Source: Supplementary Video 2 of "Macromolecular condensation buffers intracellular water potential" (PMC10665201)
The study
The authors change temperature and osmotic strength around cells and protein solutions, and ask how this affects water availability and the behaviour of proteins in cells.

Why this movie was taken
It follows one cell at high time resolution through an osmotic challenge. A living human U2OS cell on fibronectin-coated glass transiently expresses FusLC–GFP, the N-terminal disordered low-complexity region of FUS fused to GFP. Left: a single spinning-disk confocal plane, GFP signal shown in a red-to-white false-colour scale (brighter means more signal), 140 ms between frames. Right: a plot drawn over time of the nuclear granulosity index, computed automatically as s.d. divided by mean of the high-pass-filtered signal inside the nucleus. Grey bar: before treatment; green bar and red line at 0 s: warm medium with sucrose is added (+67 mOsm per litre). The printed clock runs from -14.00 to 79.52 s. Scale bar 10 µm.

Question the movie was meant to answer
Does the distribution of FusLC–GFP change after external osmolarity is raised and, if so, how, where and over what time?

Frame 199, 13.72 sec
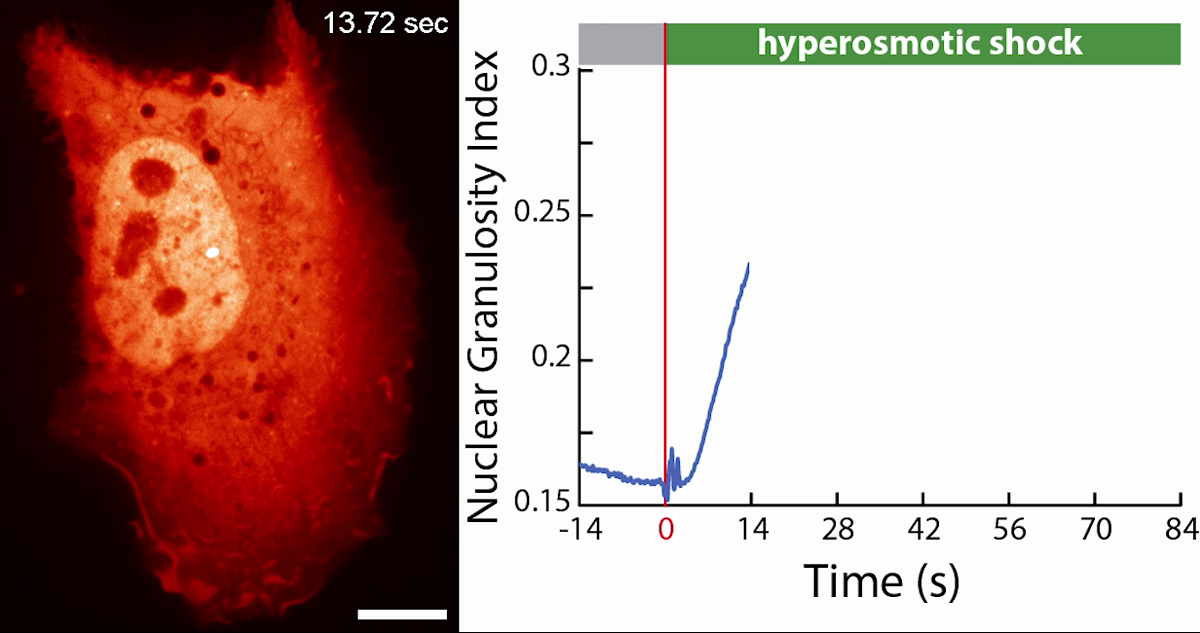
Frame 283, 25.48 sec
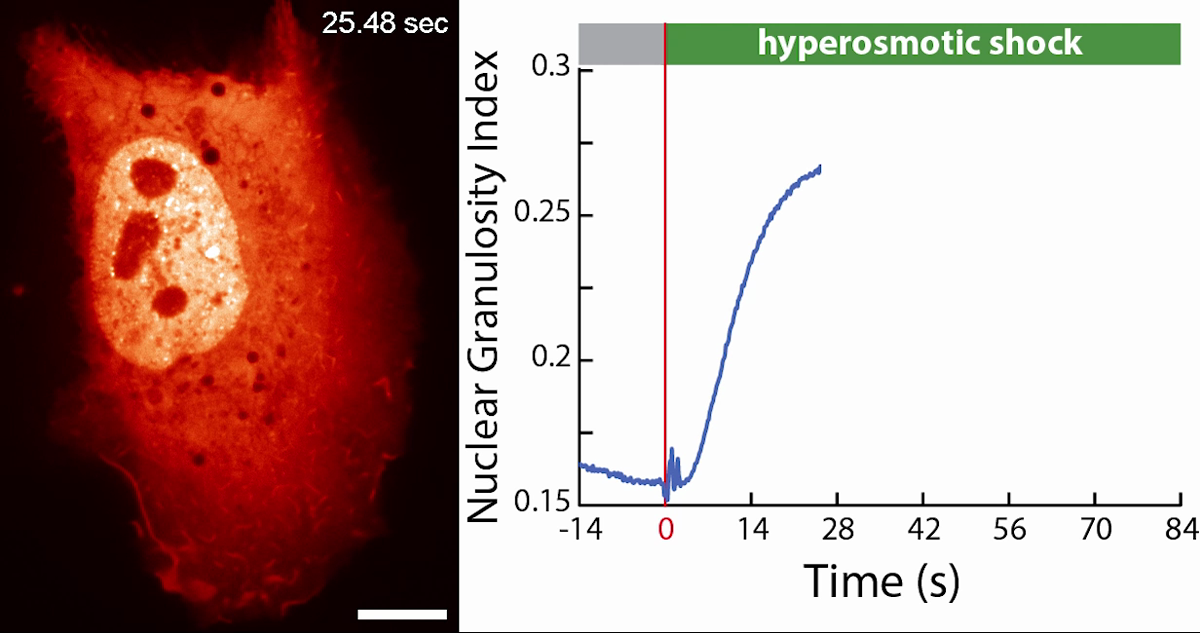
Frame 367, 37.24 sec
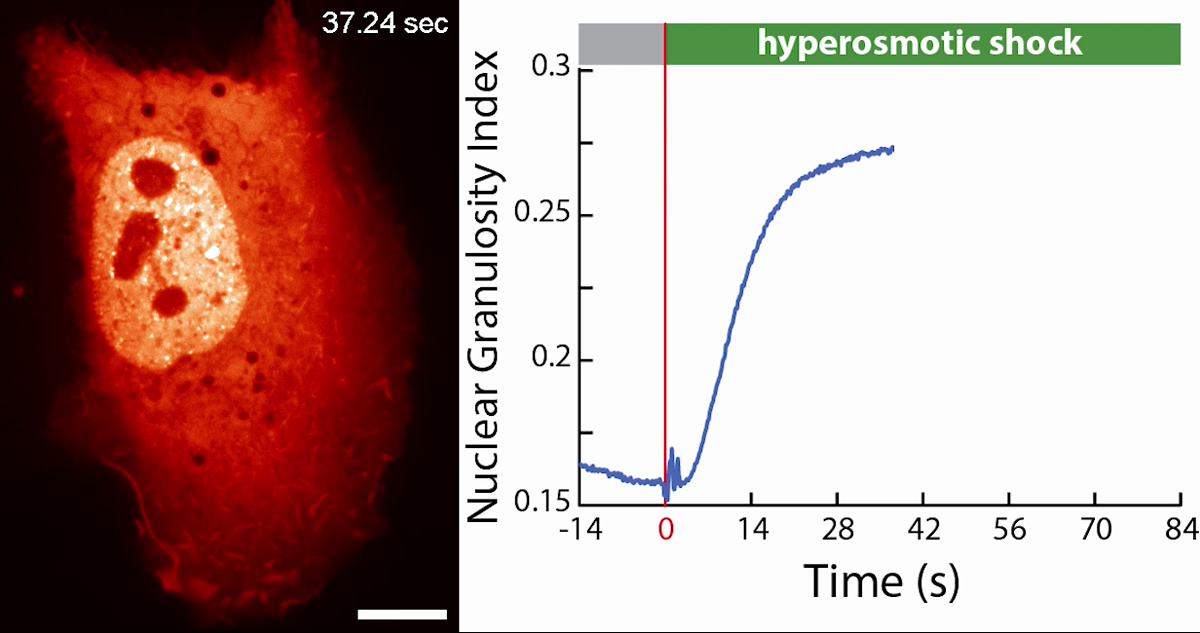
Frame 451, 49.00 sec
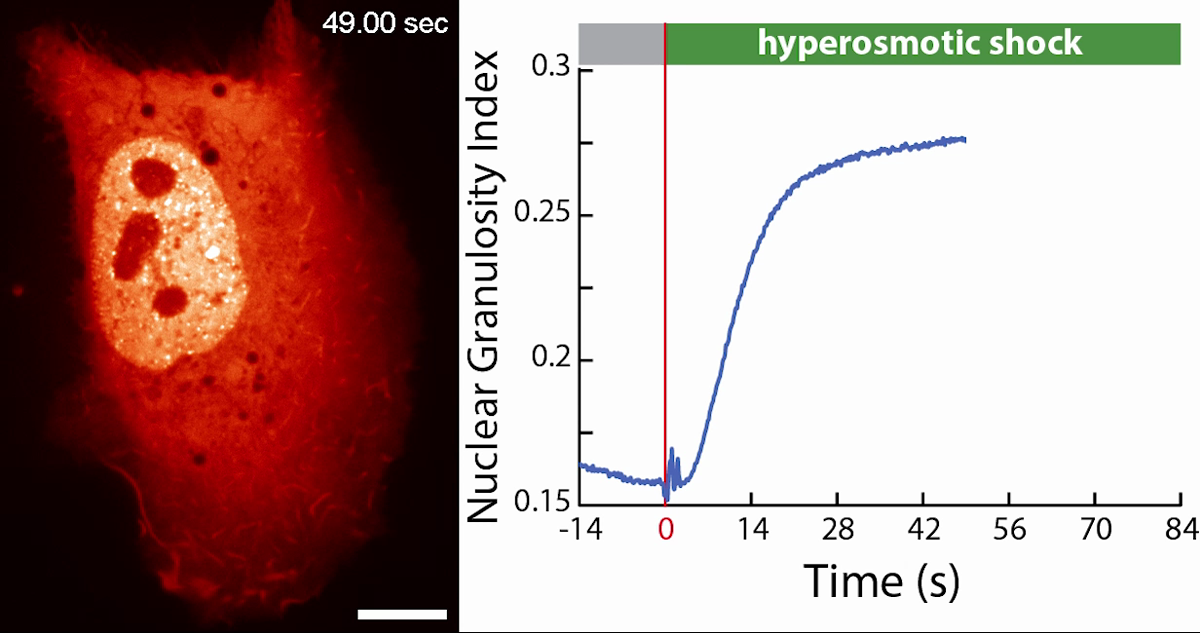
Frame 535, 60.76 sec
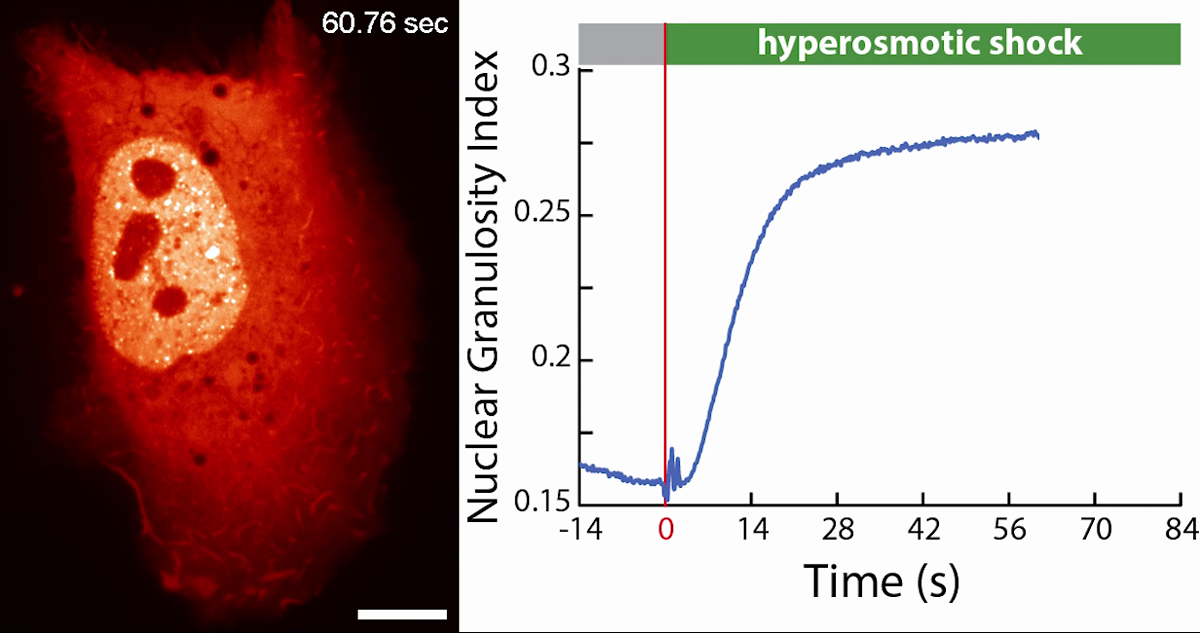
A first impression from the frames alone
A fine, apparently connected mottle seems to sharpen into discrete round foci. At about 10-18 s the whole nucleoplasm roughens at once into a fine light-dark texture. By 25 s bright patches stand out, some irregular and touching, and by 50-80 s they read as separate compact spots on a dimmer background. Texture everywhere first and discrete bodies later would fit spinodal-like demixing, or dense nucleation beyond resolution, rather than a few nuclei appearing one by one. Condensation within a pre-existing chromatin mesh is an equally plausible source of the texture.

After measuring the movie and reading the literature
Nuclear texture sharpens first, then spots appear
In the one cell filmed, adding sucrose made the faint uneven pattern already present in the nucleus stronger everywhere within about 20 seconds, and bright spots then built up at different moments; why the pattern strengthens is untested, and a sudden wave-like separation of the protein is not shown but not excluded.

One cell in one plane was filmed, without a chromatin marker or a GFP-only control at this speed. The cause of what follows is therefore untested.

The sequence the first reader saw is real. After sucrose the nucleoplasm roughens everywhere: texture grows in 12 of 12 nuclear blocks, from 2.8 % at 3 s to 4.8 % at 16 s. It still rises from 2.65 to 4.30 % with every detected peak position removed, while cytoplasm changes little, 7.7 to 8.7 %. Distinct peaks follow, from 34 at 16 s to 121 at 78 s.

The early mottle is not wholly new. At 10 s, 12 of 12 blocks match their own pre-sucrose pattern better than any mismatched pair does, and at 16 s 11 of 12 do; by 78 s only 3 of 12 do. The first reader's refuting test is thus met early, but not late.

The foci are staggered. Of 73, 47 to 53 reach half height outside the range expected if all rose together with their own measured noise; slow focus drift is not in that null. They begin at places only slightly bright before sucrose (+0.25 sd).

Several measurements go against a simple 'old pattern amplified' account. The regression slope on the earlier pattern is only about 1.1, and cytoplasm, without such texture growth, decorrelates as much as nucleus, so motion and new pattern cannot be separated. Power grows somewhat more near 1 um by 20 s (factor 4.75, against 2.9 at longer and about 4.0 at shorter wavelengths). With regional differences levelled, bright patches are more connected than random at 20 s (26 against 10 % at the 40 % cut), though not at the brightest 12 %, nor at 30 s. These points favour spinodal-like demixing or a mesh of about that spacing. The absence of coarsening (spacing falls from 1.31 to about 0.9 um), the pre-existing pattern and the staggered foci count against spinodal.

Chromatin is a plausible mesh: it is known to condense quickly under stronger osmotic stress and to shape nuclear condensates. Yet in the paper GFP alone did not gain granulosity after a weaker step (n = 7), so simple exclusion from compacting chromatin is doubtful.

The paper shows this cell and its curve and calls condensation fast and homogeneous; it does not separate texture from foci. I favour mesh-guided enrichment followed by staggered foci at 55 %, dense unresolved nucleation at 20 % and spinodal-like demixing at 15 %. GFP alone, labelled chromatin and more cells at this frame rate would decide.

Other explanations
Dense nucleation below optical resolution, mesh not needed (about 20 %). For: 73 foci stagger; texture rises with peaks masked; 97 % of 20 s peaks remain bright at the end (random 40 %). GFP alone stays diffuse. Against: match to the pre-sucrose pattern in 12 of 12 blocks at 10 s.

Spinodal-like demixing (about 15 %). For: texture grows in 12 of 12 blocks at once; modest preference near 1 um by 14-20 s; brief excess connection at 20 s. Against: the early pattern pre-exists; the preferred band is broad, and by block the 1.2-2.0 px filter leads in 8 of 12 at 20 s but the finest in 11 of 12 at 30 s; spacing falls from 1.31 um at 16 s to about 0.9 um and does not coarsen; foci are staggered. A mesh of about 1 um spacing predicts the same band.

Focus change or display scaling (about 10 %). For: flash and plane change at 0-2 s, borrowed colour scale. Against: nuclear texture rose by a factor of 1.70 from 3 to 16 s, cytoplasm by 1.13 in the same frames. A height-specific focus effect is untested.

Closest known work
Nearest: PMC12254321 (opened, passages): chromatin heterogeneity shapes growth and phase boundary of light-induced nuclear condensates in U2OS; it notes that some condensates tend to grow where chromatin is sparse. Same: a heterogeneous nuclear mesh guiding condensates. Different: light trigger, no osmotic step. Left as new: a second-scale record in one cell of texture gain preceding staggered foci.
PMC6973338 (opened): 300 mM sucrose condenses interphase chromatin, cited there as under 20 s, also shown in U2OS; fixed cells, stronger step, no FusLC.
PMC7948973 (opened): review of hyperosmotic condensation within seconds; no texture stage in passages read.
PMC10104779 (opened): fast nucleation then slow, chromatin-limited coalescence of nuclear condensates; different trigger.
PMC6679407 (opened): yeast osmotic foci in seconds.
PMC10427612 (not opened): clusters before condensation in stressed cells; a lead only.

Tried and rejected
My first draft said that growth was equal at all wavelengths and that patches were never more connected than random. Both were too strong: checks show a modest 1 um preference by 14-20 s and brief excess connection near 20 s. Part of the apparent connection before levelling came from regional differences in texture strength (10 s, 40 % cut: 22 % falls to 12 %). The first colour calibration wrapped bright values; late values were discarded and repeated in checks. Nuclear area by threshold was unreliable. The unmasked spectrum was dominated by dark holes. Searches on spinodal demixing in living nuclei gave mainly materials papers.

